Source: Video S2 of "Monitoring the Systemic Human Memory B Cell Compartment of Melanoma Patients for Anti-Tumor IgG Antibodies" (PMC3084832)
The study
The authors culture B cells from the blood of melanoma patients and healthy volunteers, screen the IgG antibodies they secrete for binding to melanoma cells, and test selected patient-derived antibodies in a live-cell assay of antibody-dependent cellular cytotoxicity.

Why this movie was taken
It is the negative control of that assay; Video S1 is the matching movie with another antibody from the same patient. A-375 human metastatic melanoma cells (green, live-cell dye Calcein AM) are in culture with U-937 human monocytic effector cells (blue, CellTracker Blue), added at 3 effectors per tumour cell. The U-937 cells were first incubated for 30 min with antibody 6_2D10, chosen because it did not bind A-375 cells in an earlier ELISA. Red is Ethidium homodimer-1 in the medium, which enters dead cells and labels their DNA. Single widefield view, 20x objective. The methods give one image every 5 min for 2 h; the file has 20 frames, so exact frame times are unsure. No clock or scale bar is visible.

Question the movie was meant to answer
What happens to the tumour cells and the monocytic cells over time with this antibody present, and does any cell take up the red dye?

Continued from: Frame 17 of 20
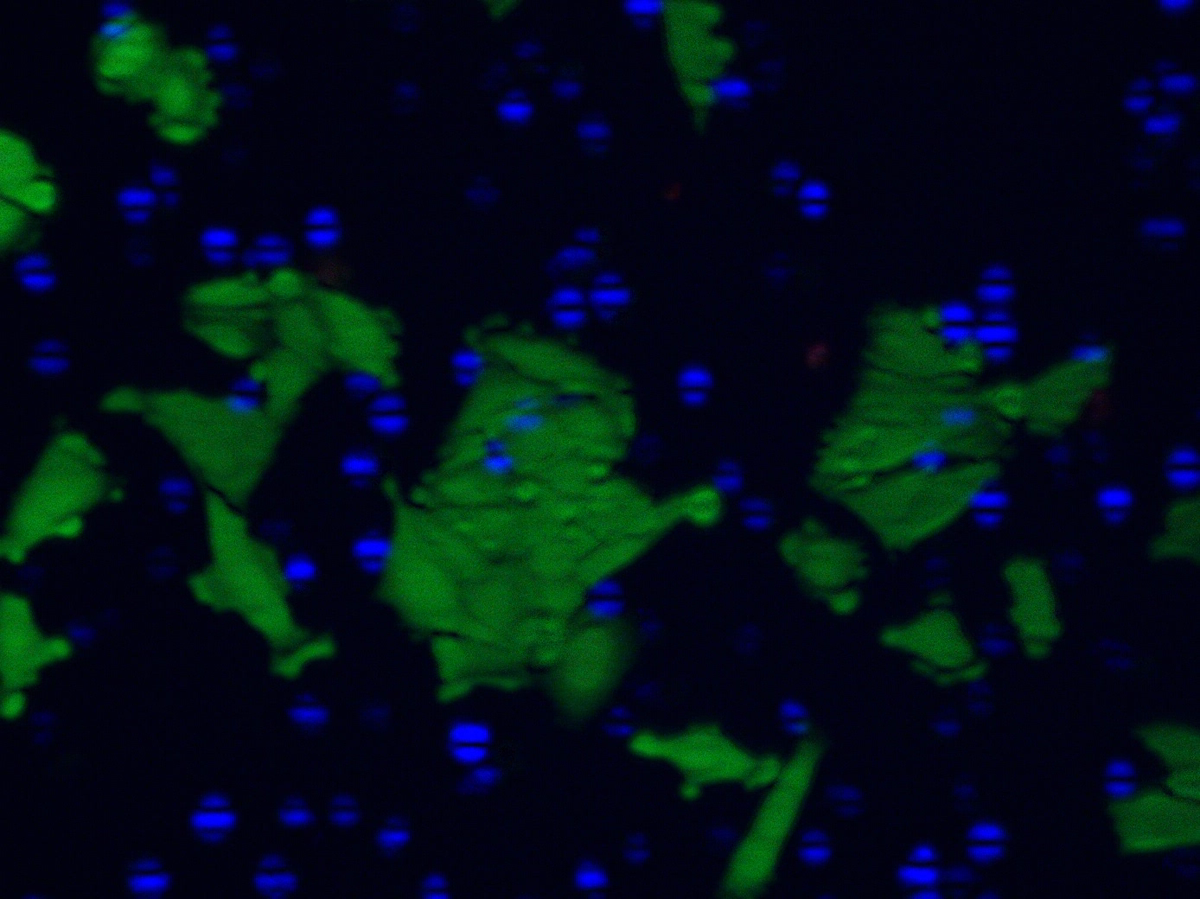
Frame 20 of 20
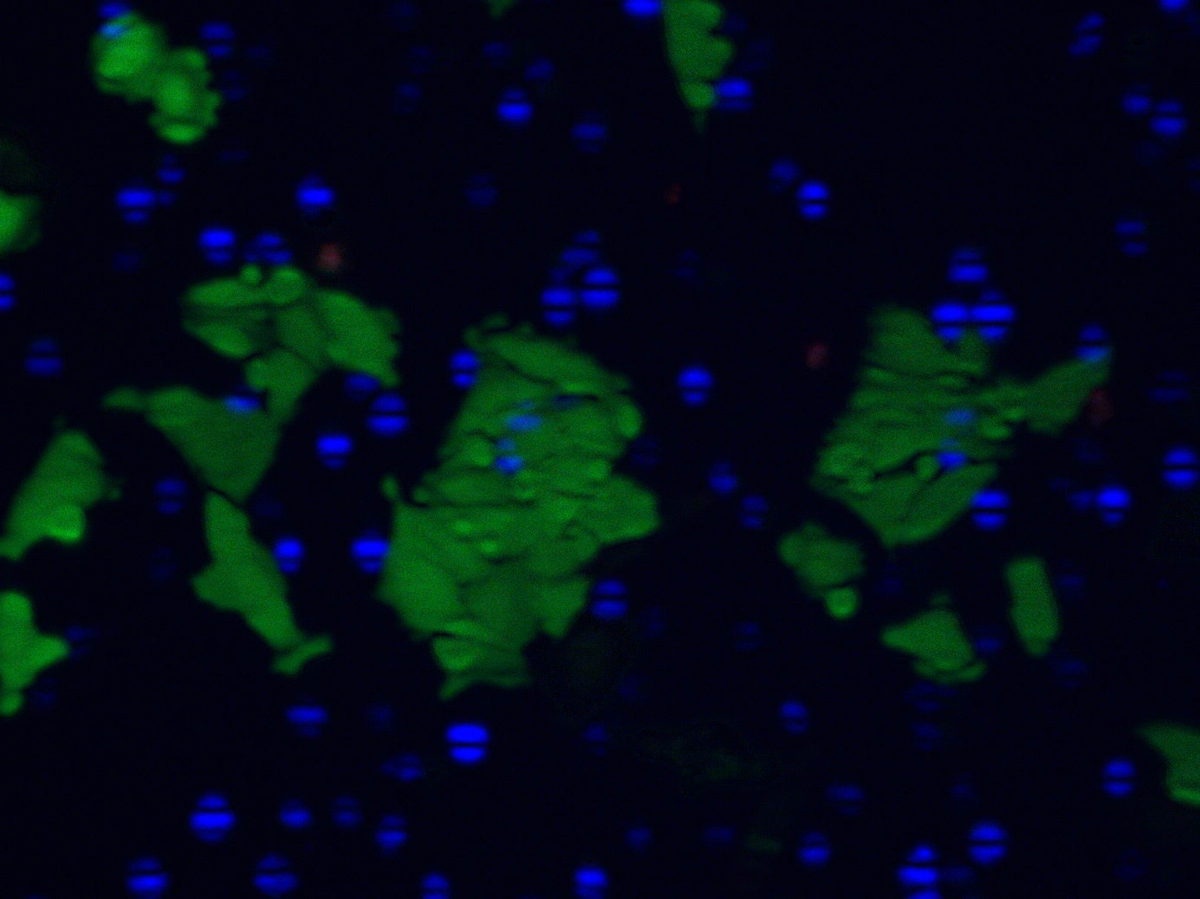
Membrane failure now reaches individual attached melanoma cells, and this changes the reading of the control. The lower cell of the pair at the right margin empties first. The rod-shaped cell and the large island's arm, whose bulb was still swelling, follow, then the knobbed cell beside the rod, the broad cell at the island's lower edge with the granular round body, and the bulging cell at the left margin. Each drops to a few per cent to a sixth of its calcein within one frame, some leaving faint ghosts, while adjacent cells stay bright. That points to sudden rupture rather than bleaching. About 15% of the calcein-filled area is lost.

These cells show no clear ethidium homodimer-1 yet. In the beaded cell its signal is still strengthening, so DNA labelling may lag.

Contact does not predict the outcome. The broad cell and the rod had each held a U-937 cell almost from the start, and one rested on the arm's bulb, but none clearly touched the left-margin cell, and several tumour cells under equally long contact survive. Antibody-independent killing, weak 6_2D10 binding or light damage are all possible; the movie cannot separate them.

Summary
Antibody-dependent killing needs IgG to bridge tumour antigen and the monocyte's Fcγ receptors. Here 6_2D10 was expected to leave that bridge missing. Times are approximate, assuming 5–6 min per frame.

Up to frame 17 (80–100 min), the spread A-375 cells keep calcein, although some U-937 cells stay on them throughout. Loose U-937 cells drift in a shared direction from the start, probably in medium flow, and some gather beside other U-937 cells. Shared calcein dimming probably reflects bleaching or optics.

One small rounded tumour cell, blebbed from the start, breaks into beads by frame 8 (about 35–45 min), before any clear U-937 contact. By frame 17 it has lost calcein and admitted ethidium, probably ending apoptosis with membrane failure.

From about frame 14, smooth bulges grow on several spread cells. Between frames 17 and 20 (80–120 min), individual attached cells abruptly empty of calcein: one at the right margin, the island's arm and the rod-shaped cell, then the knobbed cell, the broad cell at the island's lower edge and one at the left margin. About 85% of the calcein-filled area remains.

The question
The movie answers it partly. U-937 cells touch tumour cells without visible recruitment or attack. Contact does not predict outcome: many touched cells survive, the broad cell and the rod empty after holding a U-937 cell almost from the start, and the left-margin cell empties without one. Only one melanoma cell clearly becomes ethidium-positive, where the beaded cell was (frames 16–20). Two other ethidium-positive bodies were present at the start, and a small speck drifted in as probable debris (frame 6 onward).

The late losses prevent a simple "no killing" verdict. In Video S1, with another antibody, bulges are visible by about frame 5, cells empty from about frame 9, and over 80% of the initial tumour area has emptied by frame 20. Loss here is later and smaller, consistent with less killing by 6_2D10. But the control shows a similar bulge-then-empty sequence, so it is not specific to the other antibody. One field of each, with different starting cells and display settings, cannot establish cause; wells without effectors or antibody are needed.

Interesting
1. The attached cells that empty late lie below the large island and also at both side margins, so the stress is probably shared by the whole field, such as light damage or a released toxin. In Video S1 nuclear ethidium builds up over many frames after calcein is lost, so its absence here may mean only that filming stopped too soon. I am confident of the calcein loss, not its cause. Longer filming, lower light and effector-free wells would test this.

2. Large smooth bulges precede emptying in the island's arm and the left-margin cell, and surviving cells carry them at frame 20. The same order is clearer in Video S1, where ballooning blebs grow for several frames before rupture. This may be swelling of an injured cell. The horizontal creases in the islands are less reliable, because they run parallel to the U-937 notches. My confidence is moderate. Actin and annexin V imaging, with caspase inhibitors or raised medium osmolarity, could separate apoptosis from osmotic swelling.

3. Some U-937 cells grow much dimmer while staying in place, to about 40% of their frame 6 signal, although others nearby keep 85–90%. They may be leaking CellTracker or dying, without visible ethidium. My confidence is low, because focus and the notches also affect this signal. U-937 cells filmed alone, with focal stacks and a second viability dye, would test it.

